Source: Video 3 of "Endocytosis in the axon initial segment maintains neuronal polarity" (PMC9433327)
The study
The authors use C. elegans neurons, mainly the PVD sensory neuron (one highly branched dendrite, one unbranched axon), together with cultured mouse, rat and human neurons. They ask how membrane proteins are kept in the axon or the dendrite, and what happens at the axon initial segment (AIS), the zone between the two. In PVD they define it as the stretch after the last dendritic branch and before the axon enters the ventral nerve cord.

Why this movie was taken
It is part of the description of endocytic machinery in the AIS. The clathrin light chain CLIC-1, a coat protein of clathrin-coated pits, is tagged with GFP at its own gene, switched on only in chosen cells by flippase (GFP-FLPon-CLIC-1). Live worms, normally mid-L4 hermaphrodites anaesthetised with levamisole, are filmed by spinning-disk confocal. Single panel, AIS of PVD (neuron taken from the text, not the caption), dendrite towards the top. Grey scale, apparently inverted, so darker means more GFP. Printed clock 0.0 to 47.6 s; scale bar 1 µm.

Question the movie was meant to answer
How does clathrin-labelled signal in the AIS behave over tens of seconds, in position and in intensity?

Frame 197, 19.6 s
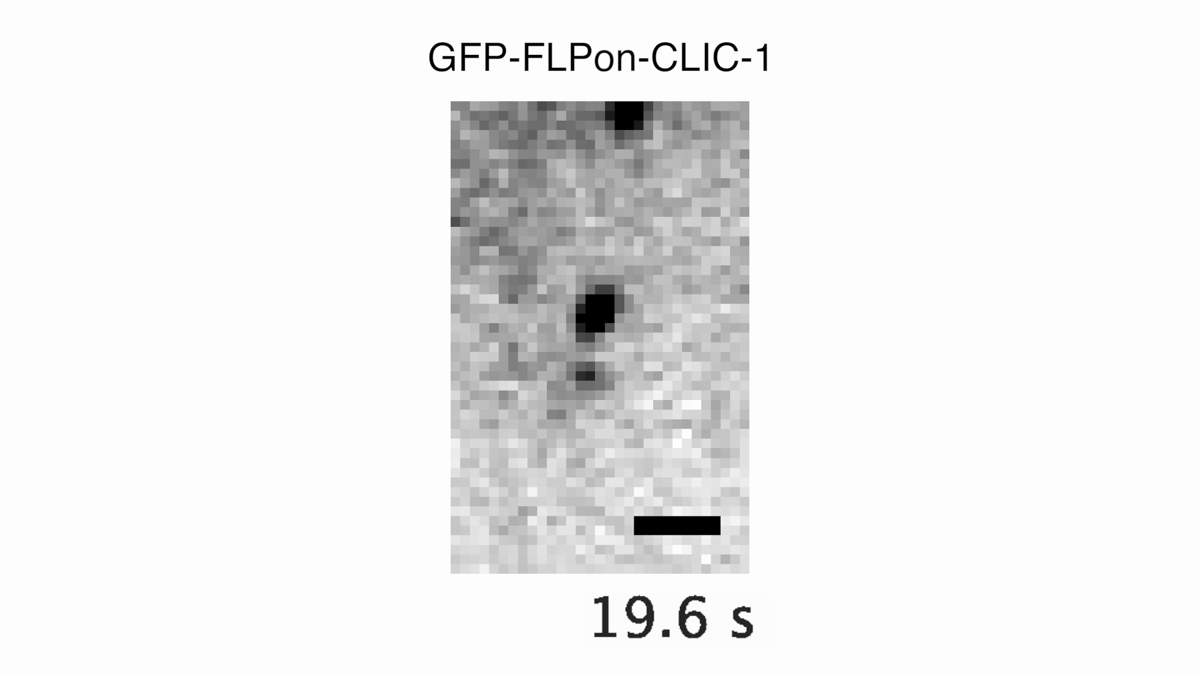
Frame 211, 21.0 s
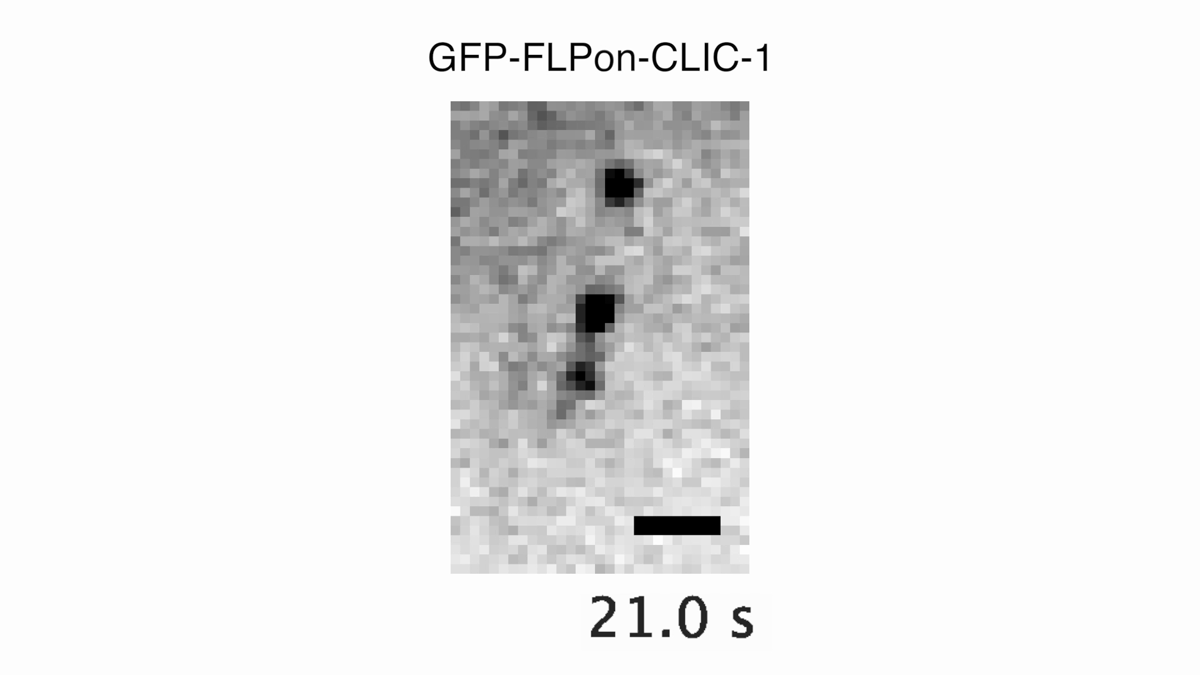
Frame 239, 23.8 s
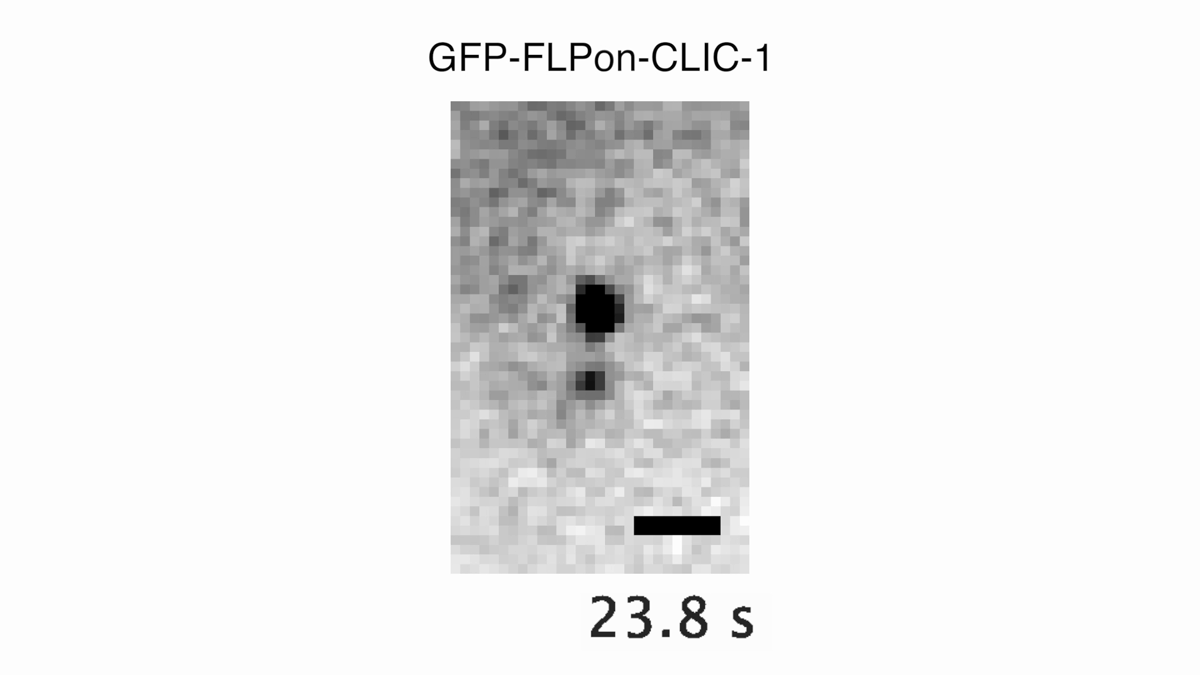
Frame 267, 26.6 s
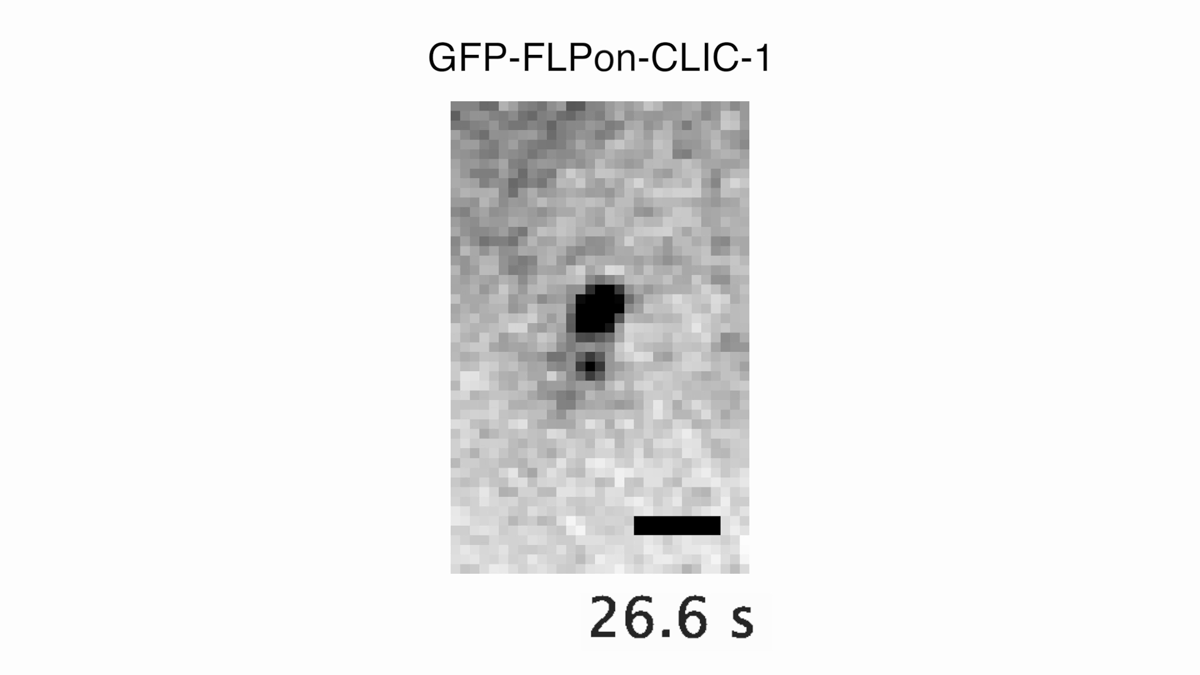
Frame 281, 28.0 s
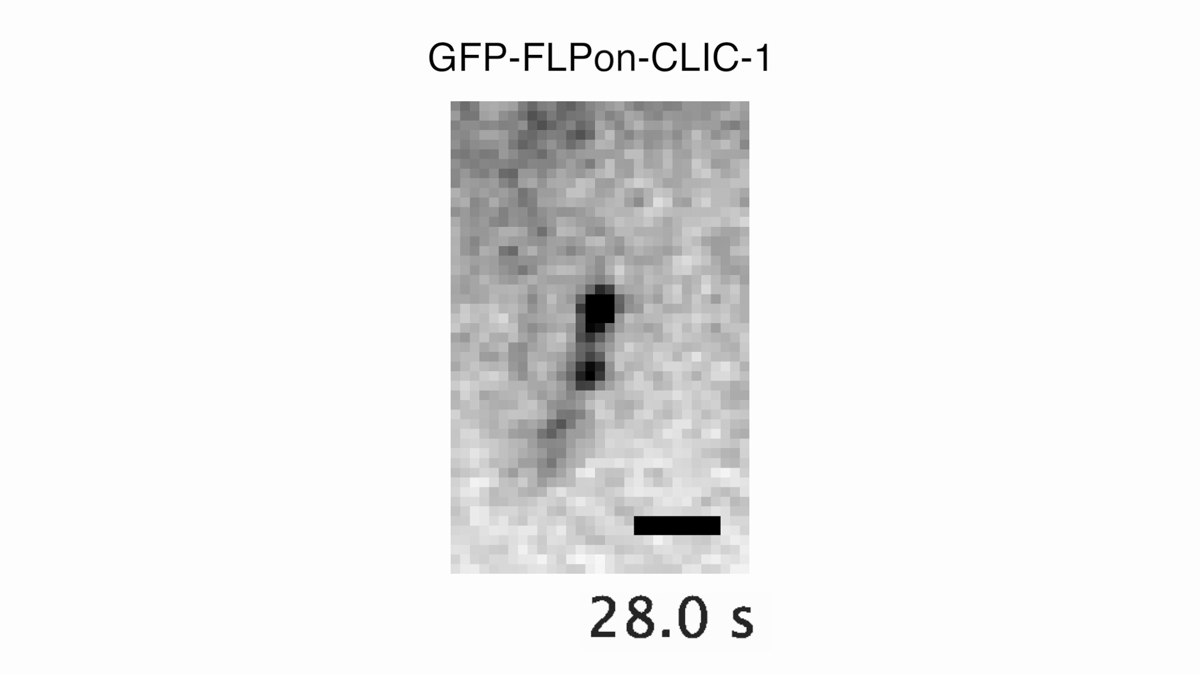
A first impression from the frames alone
A clathrin-rich structure from the dendrite side probably stops at a resident clathrin site for about 4 s and then moves on. Frames: a saturated CLIC-1 spot appears at the dendrite edge at 19.6 s. It lies about 1.5 µm from the strong assembly at 21.0 s and about 1.4 µm away at 22.4 s, and is gone at 23.8 s. The strong core is about 60% larger from 23.8 to 26.6 s. At 28.0 s it returns to its former size, in the same frame as a streak toward the axon. Inference: the visitor docks or lies beside the fixed assembly and is released, so the fixed clathrin is a stopover rather than an end point. This matters because the AIS is proposed to stop or retrieve membrane proteins that stray between compartments, and here a clathrin carrier seems to cross after a stop. Arrival and exit fall between frames, and saturation prevents an intensity budget. Loss from focus on arrival, fusion, or later compaction of the assembly remain possible.

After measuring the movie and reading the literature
A moving clathrin spot pauses at a fixed one
In one recording of a living worm neuron, one bright moving spot of the coat protein clathrin reached a fixed clathrin spot at the start of the axon, their brightness added up for about four seconds, and the moving spot then probably went on towards the axon.

This rests on one event in one neuron, in the only clathrin movie available. Whether carriers stop at clathrin sites more often than elsewhere, and what this carrier holds, could not be tested.

The movie shows clathrin in the axon initial segment of a living worm: a bright fixed spot, a dimmer partner and, once, a bright visitor from the dendrite side. The first reader saw the fixed spot swell as the visitor vanished, then a streak towards the axon.

The pixels agree. There are 35 real exposures, 1.4 s apart. The visitor is seen in three of them, nearly still 1.4-1.5 µm from the fixed spot in the last two. In the next three the fixed spot has 16-18 saturated pixels; the other 32 exposures have 7-12. Fitting the unsaturated flanks gives an excess of about 470 units, and the visitor alone gives 480-525. Simulated clipped spots return such sums, and half a visitor would not fit. At 28.0 s the fixed spot is back to its former level, with the strongest axon-side streak of the movie; the same scan moved sideways shows none.

So the visitor very probably lay on or beside the fixed spot for about 3-5 s. That it left towards the axon is likely but inferred. Three measurements do not help: the streak holds about half the visitor's signal, a weaker streak occurs at 1.4 s without a visitor, and the added light fits slightly to the dendrite side throughout.

'Stopover' goes further than the data. One of the carrier's two visible pauses was at a site with no fixed clathrin, measured as background in the other exposures. The fixed spot shows no net gain. In Video 5, a DMA-1 movie whose caption and on-screen label disagree on the compartment, some moving spots end at residents while one track crosses them without a clear stop. An ordinary pause is the simplest account; its cause is untested.

The paper already plots the event. Extended Data Fig. 2p matches this recording, with the vesicle arrowed, its pause, a dark block on the stationary line and a faint line beyond. The caption calls it a mobile transport vesicle, and the text uses the recording to show that most puncta are stationary. The stop is not discussed. Stalling at stationary cargo or in actin-rich zones is known.

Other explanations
1. Ordinary pause (microtubule end, crowding or actin) that fell at the resident. For: the earlier pause at a bare site; a Video 5 track crosses residents without a clear stop. Against: nothing measured; its cause is untested. About 65-70%, a subset of the best explanation.
2. Specific docking or clathrin exchange. For: overlap with the resident. Against: resident 683 before and 632 after, no net gain; the bare-site pause; n = 1. About 10%.
3. Visitor left focus or reversed and the resident brightened on its own. For: 1.4 s sampling. Against: excess equals the visitor; both ends match in time; no such brightening in the other 32 exposures. About 7%.
4. Fusion, then compaction or uncoating, or a dendrite-ward or out-of-focus exit, with an unrelated or only partly related streak. For: half the signal; the 1.4 s streak without a visitor; added light on the dendrite side. Against: the strongest streak of the movie falls in the exposure of the return; no spot reappears on the dendrite side by 28.0 s. About 15%.
5. Display artefact, focus jump or gut autofluorescence. Against: background and partner do not step with the resident, and the positions lie on one smooth path. About 3%.

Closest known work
Nearest: PMC9433327 (source, opened) plots this same event and calls it a mobile transport vesicle. Left as new: only the reading of the stop, its dwell and the matching intensity sum, n = 1.

PMC6823667 (opened, review): cites Sood 2018 for stationary cargo impeding moving cargo of any type and stalling in actin-rich regions. Same: a carrier stalls at stationary cargo. Differs: not clathrin, not the PVD AIS. Sood 2018 itself was not opened.

PMC5581344 (opened): recruited myosin-V immobilises cargo in the proximal axon; cites Al-Bassam 2012 for dendritic carriers that stop and reverse in the AIS. Same: stops in the AIS. Differs: anchoring or reversal, where here the carrier probably continues.

PMC7873188 (abstract only): vesicle precursors pause at microtubule ends and go on. Differs: cargo and site.

PMC11081264 (opened, searched): C. elegans carriers and adaptors AP-1/AP-3; its list includes Vasudevan 2023 on stationary cargo clusters (title only).

PMC8813055 (opened, searched): stable postsynaptic clathrin zone; the returned passages describe no visiting carrier. PMC5266526 (AP-1/AP-3 polarity) could not be opened.

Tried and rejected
Two-source fits placed the added source 82, 169 and 144 nm from the resident, on the dendrite side each time; near the saturation and resolution limit, so docking cannot be told from lying alongside, and the direction disagrees with the paper's kymograph. Principal-axis and extent measures of the core were uninformative. Fainter particles near the dendrite end at 11-14 s and at 33.6 s could not be followed through the resident, so they give no second event. The paper's figure could not be measured by script and was read by eye. Tracks in Videos 1 and 5 cross too often for a reliable count of stops by eye.

